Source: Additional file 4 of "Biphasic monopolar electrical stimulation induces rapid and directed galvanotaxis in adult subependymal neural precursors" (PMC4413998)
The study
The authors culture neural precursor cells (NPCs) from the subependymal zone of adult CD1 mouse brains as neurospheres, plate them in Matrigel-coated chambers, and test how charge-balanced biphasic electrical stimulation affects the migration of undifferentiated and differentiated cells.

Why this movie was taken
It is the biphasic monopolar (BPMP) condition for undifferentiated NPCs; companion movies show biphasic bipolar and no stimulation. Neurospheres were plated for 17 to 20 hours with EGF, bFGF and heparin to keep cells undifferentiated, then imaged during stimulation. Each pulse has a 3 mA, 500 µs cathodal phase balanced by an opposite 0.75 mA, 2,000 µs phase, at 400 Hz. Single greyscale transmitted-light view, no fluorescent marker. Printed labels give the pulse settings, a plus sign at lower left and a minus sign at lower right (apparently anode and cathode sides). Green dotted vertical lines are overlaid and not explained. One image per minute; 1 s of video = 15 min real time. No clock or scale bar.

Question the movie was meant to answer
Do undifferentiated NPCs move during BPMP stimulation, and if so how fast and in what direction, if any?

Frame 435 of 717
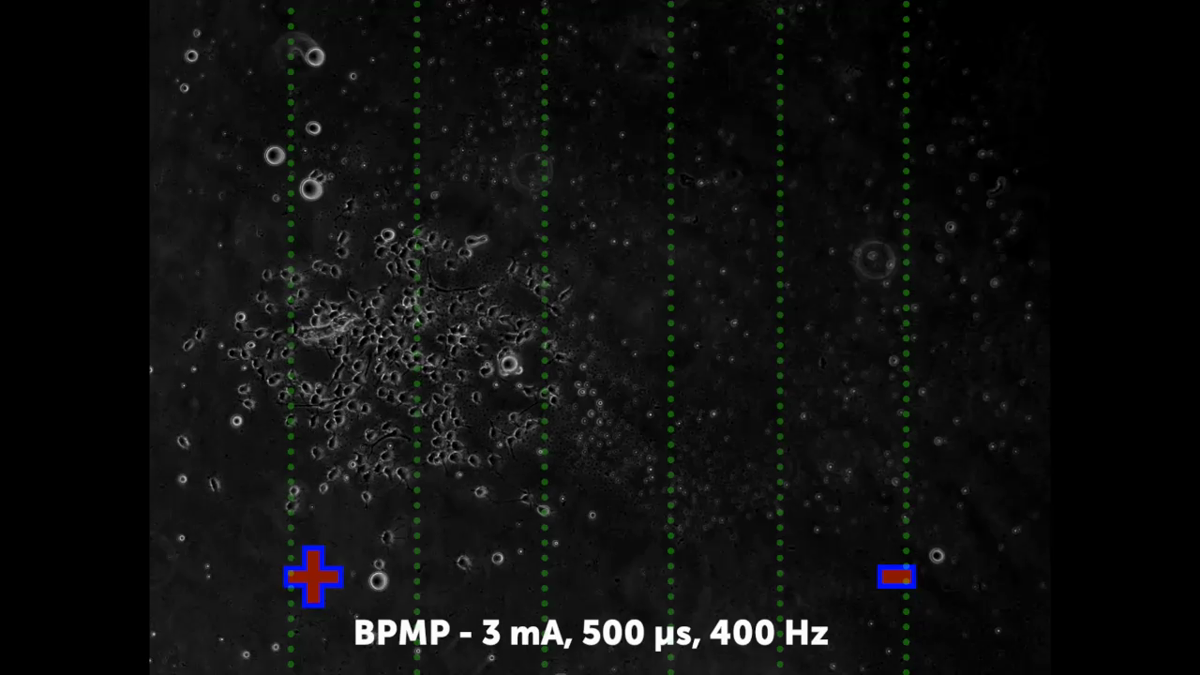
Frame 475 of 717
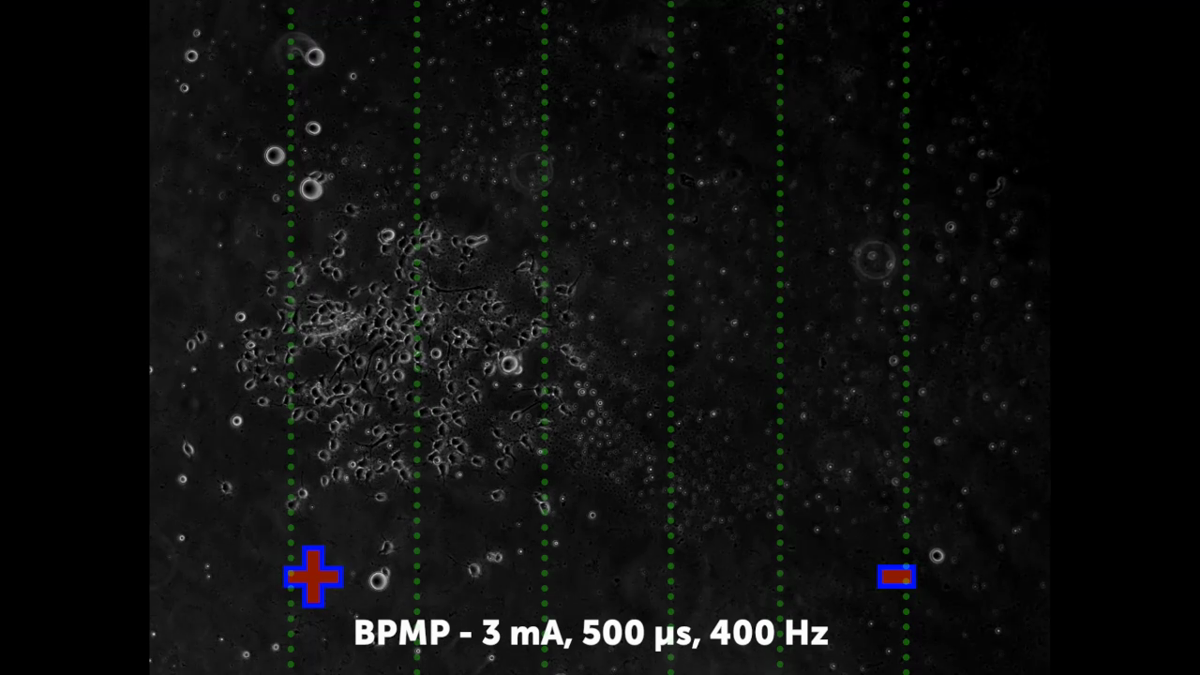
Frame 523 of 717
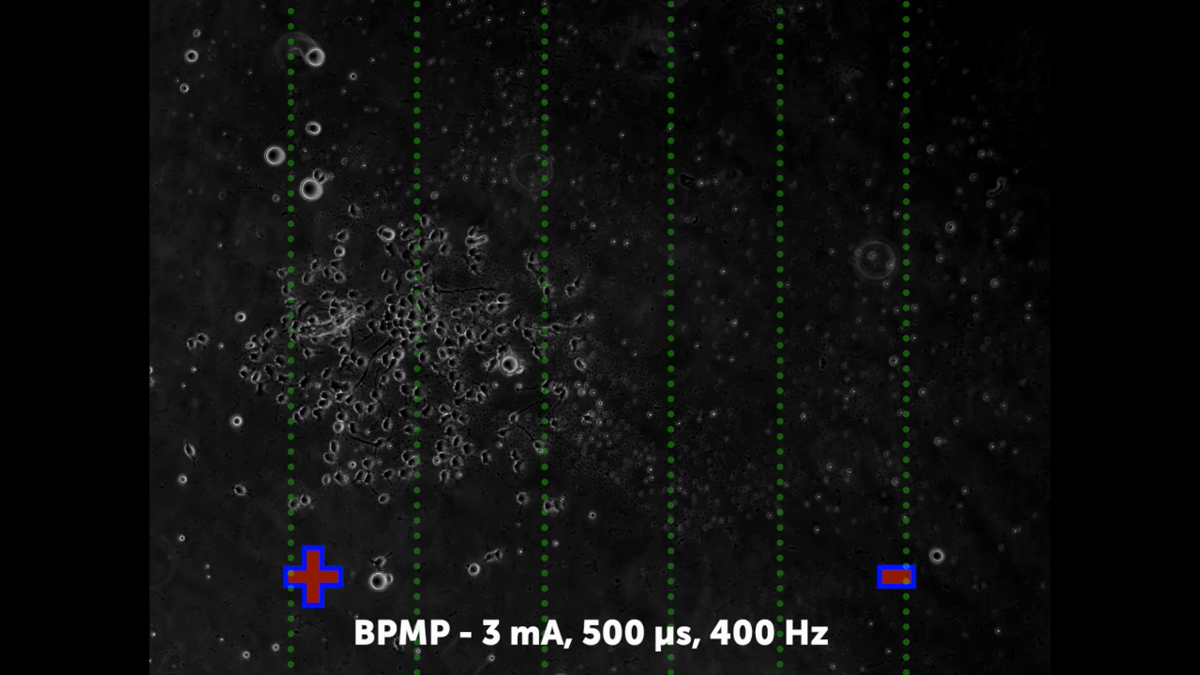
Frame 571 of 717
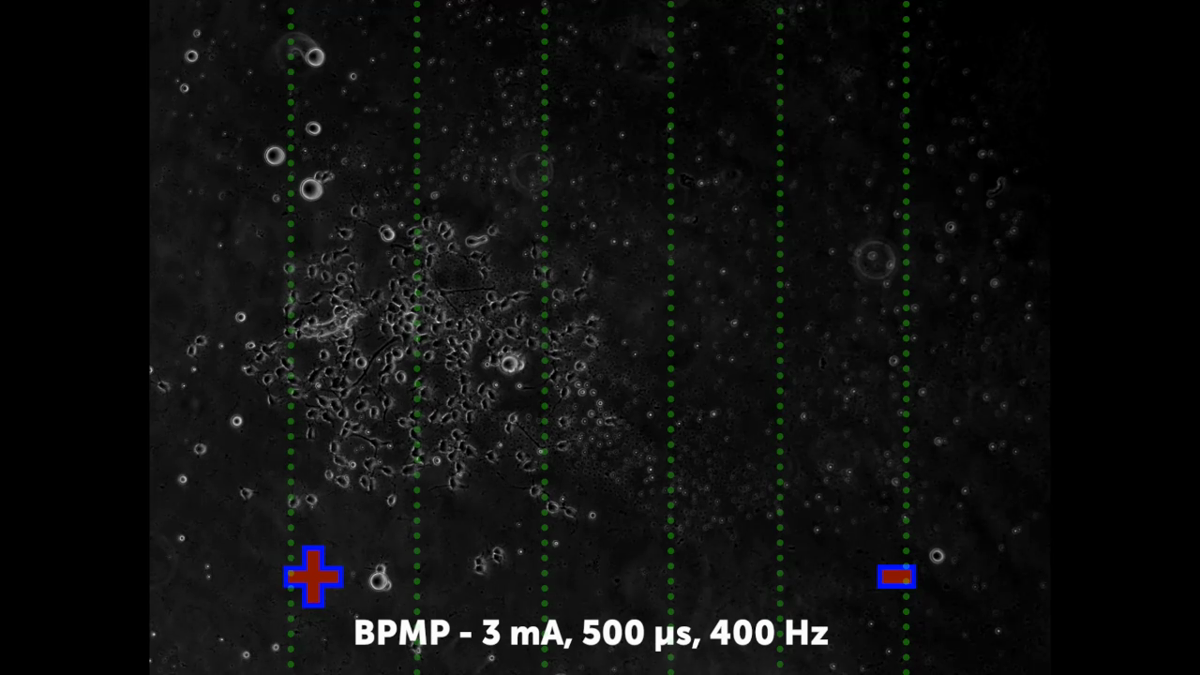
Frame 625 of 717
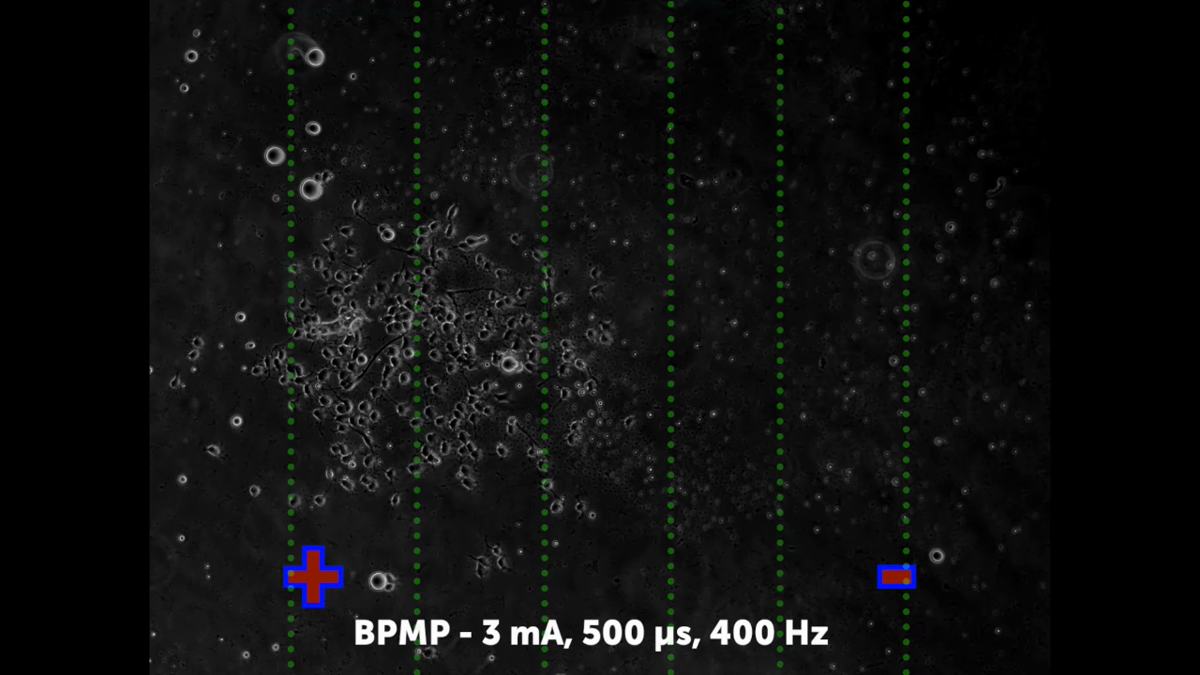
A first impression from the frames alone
A strongly directed cell pair divides and its daughters make little net progress for about an hour. Seen: one of these cells gained nearly two body lengths in about 25 minutes before dividing. Both then rounded and cleaved one after the other; the daughters put out processes but the cluster shifts little from about frame 591 to the end, while other isolated cells keep drifting cathode-ward. Established: mitotic rounding dismantles most adhesions. Inference: re-spreading alone should not take this long, so division may reset front-rear polarity or the daughters may hold each other by contact. This would make the cell cycle a major source of the uneven response. It is one small cluster.

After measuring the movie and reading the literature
Newly divided neural precursors crawl slowly toward the cathode
In 3 of the 4 cell divisions that could be followed, the touching daughters crept toward the cathode more slowly than free cells nearby, but some cells that were not dividing stalled at least as much, so division cannot be singled out as the cause.

The decisive test, daughters that separate after division, cannot be run here, and the available control came out against division being necessary: an undivided pair stalled at least as much.

Undifferentiated neural precursors in this movie drift toward the cathode under biphasic monopolar pulses. The first reader picked two isolated cells that divided and asked whether division switches off guidance for an hour.

The events are real. The right-hand cell advanced 17 px, about one and a half body lengths, in roughly 24 minutes, then stopped, rounded and cleaved near frame 475. The left-hand cell followed near frame 530. The four daughters flattened, put out processes in several directions and stayed in contact to the end.

The stall is overstated. With landmarks stable to within 0.4 px, the group's centroid moved 7 px cathode-ward in the last hour, twice as much in the second half as in the first. Six of six free cells near the colony's edge went further, 9 to 39 px. Yet 39% of track windows and 21% of neighbouring foursomes were as slow, and the population did not slow down.

Four divisions could be followed, and in three the touching daughters were slow. The third is a separate cell that cleaved near frame 405 beside debris; its daughters gained 12-13 px over frames 501-641 while an undivided neighbour gained 35 px. Its mother was not advancing beforehand, so no loss of speed is shown there. The fourth, early division was mixed: one probable daughter moved off within about 50 minutes and its sister lagged. Two crowded divisions were unreadable. The other movies lack directed drift.

Does division cause it? The undivided pair advanced about 4 px in two and a half hours, with the caveat that one member may come from a division three hours earlier. A lone cell with a long trailing process held its place for over two and a half hours. Contact or tethering is thus enough to hold a cell. In both slow clusters the sisters never separated, so a polarity reset cannot be told from contact. The wider inference, that the cell cycle is a major source of unevenness, is not supported by about six divisions in six hours.

The paper's searched passages do not discuss dividing cells, and the averages in Fig 3 and Additional file 5 could not show this. The nearest paper opened, on the same cells in direct current, does not treat it in the passages found. A study of embryonic skin, known only from its abstract, reports faster movement after birth.

Verdict: a modest slowing of touching daughters is seen; its cause is untested.

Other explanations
1. Division itself resets front-rear polarity and delays field response for 1-2 h, independently of contact. For: two clusters (3 divisions) are slow beyond 60-100 min after cleavage. Against: never seen without contact; after the division at about frame 55, one probable daughter is already displaced about 15 px by frame 153 and goes on from x 200 to 219 over frames 181-261, while its probable sister lags (identity uncertain in a clump). About 20%.
2. Chance or local substrate/debris. For: 39% of track windows and 21% of 4-cell groups are as slow; the second clone sits beside debris. Against: free cells near both clusters are faster. About 20%.
3. Global loss of field, stage drift or splicing. Excluded by steady population displacement and stable landmarks.
4. Cell cycle as a MAJOR source of uneven response. Not supported: about 6 divisions recognised in 6 h among hundreds of cells; at least 3 hand-checked cells (the pair and the tailed cell) stalled without dividing at the time. The division history of the other slow tracks was not checked. Under 10%.

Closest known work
Nearest opened: PMC3166127 (keyword passages): same lab and cells in direct-current fields, cathodal migration; the passages found do not treat dividing cells. Left as new: slow touching daughters after 3 of 4 followable divisions in a pulsed field, cause unknown. By abstract only: PMC10553821, newly divided embryonic skin mesenchymal cells move rapidly and persistently for about 3 h, then slow; links division to motility with the opposite sign, no electric field. PMC9582662, model of cell-cell interactions in osteoblast electrotaxis, no division. PMC3877381, contact inhibition of locomotion in neural crest, no field. No paper on galvanotaxis after division surfaced in 7 searches, which is a limited search.

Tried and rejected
Stage drift, global slowdown and loss of stimulation as causes (rejected). A first cluster centroid included caption pixels and was redone with small objects and the caption excluded. Rounded-object detection to find all divisions: most hits were debris; (316,324) at frames 27-105 was debris, not a mitosis; the hit at (404,376), frames 659-695, was not inspected. Two divisions in the crowd (about frames 296 and 538) could not be followed. The frame rate could not be recovered from duplicate frames.

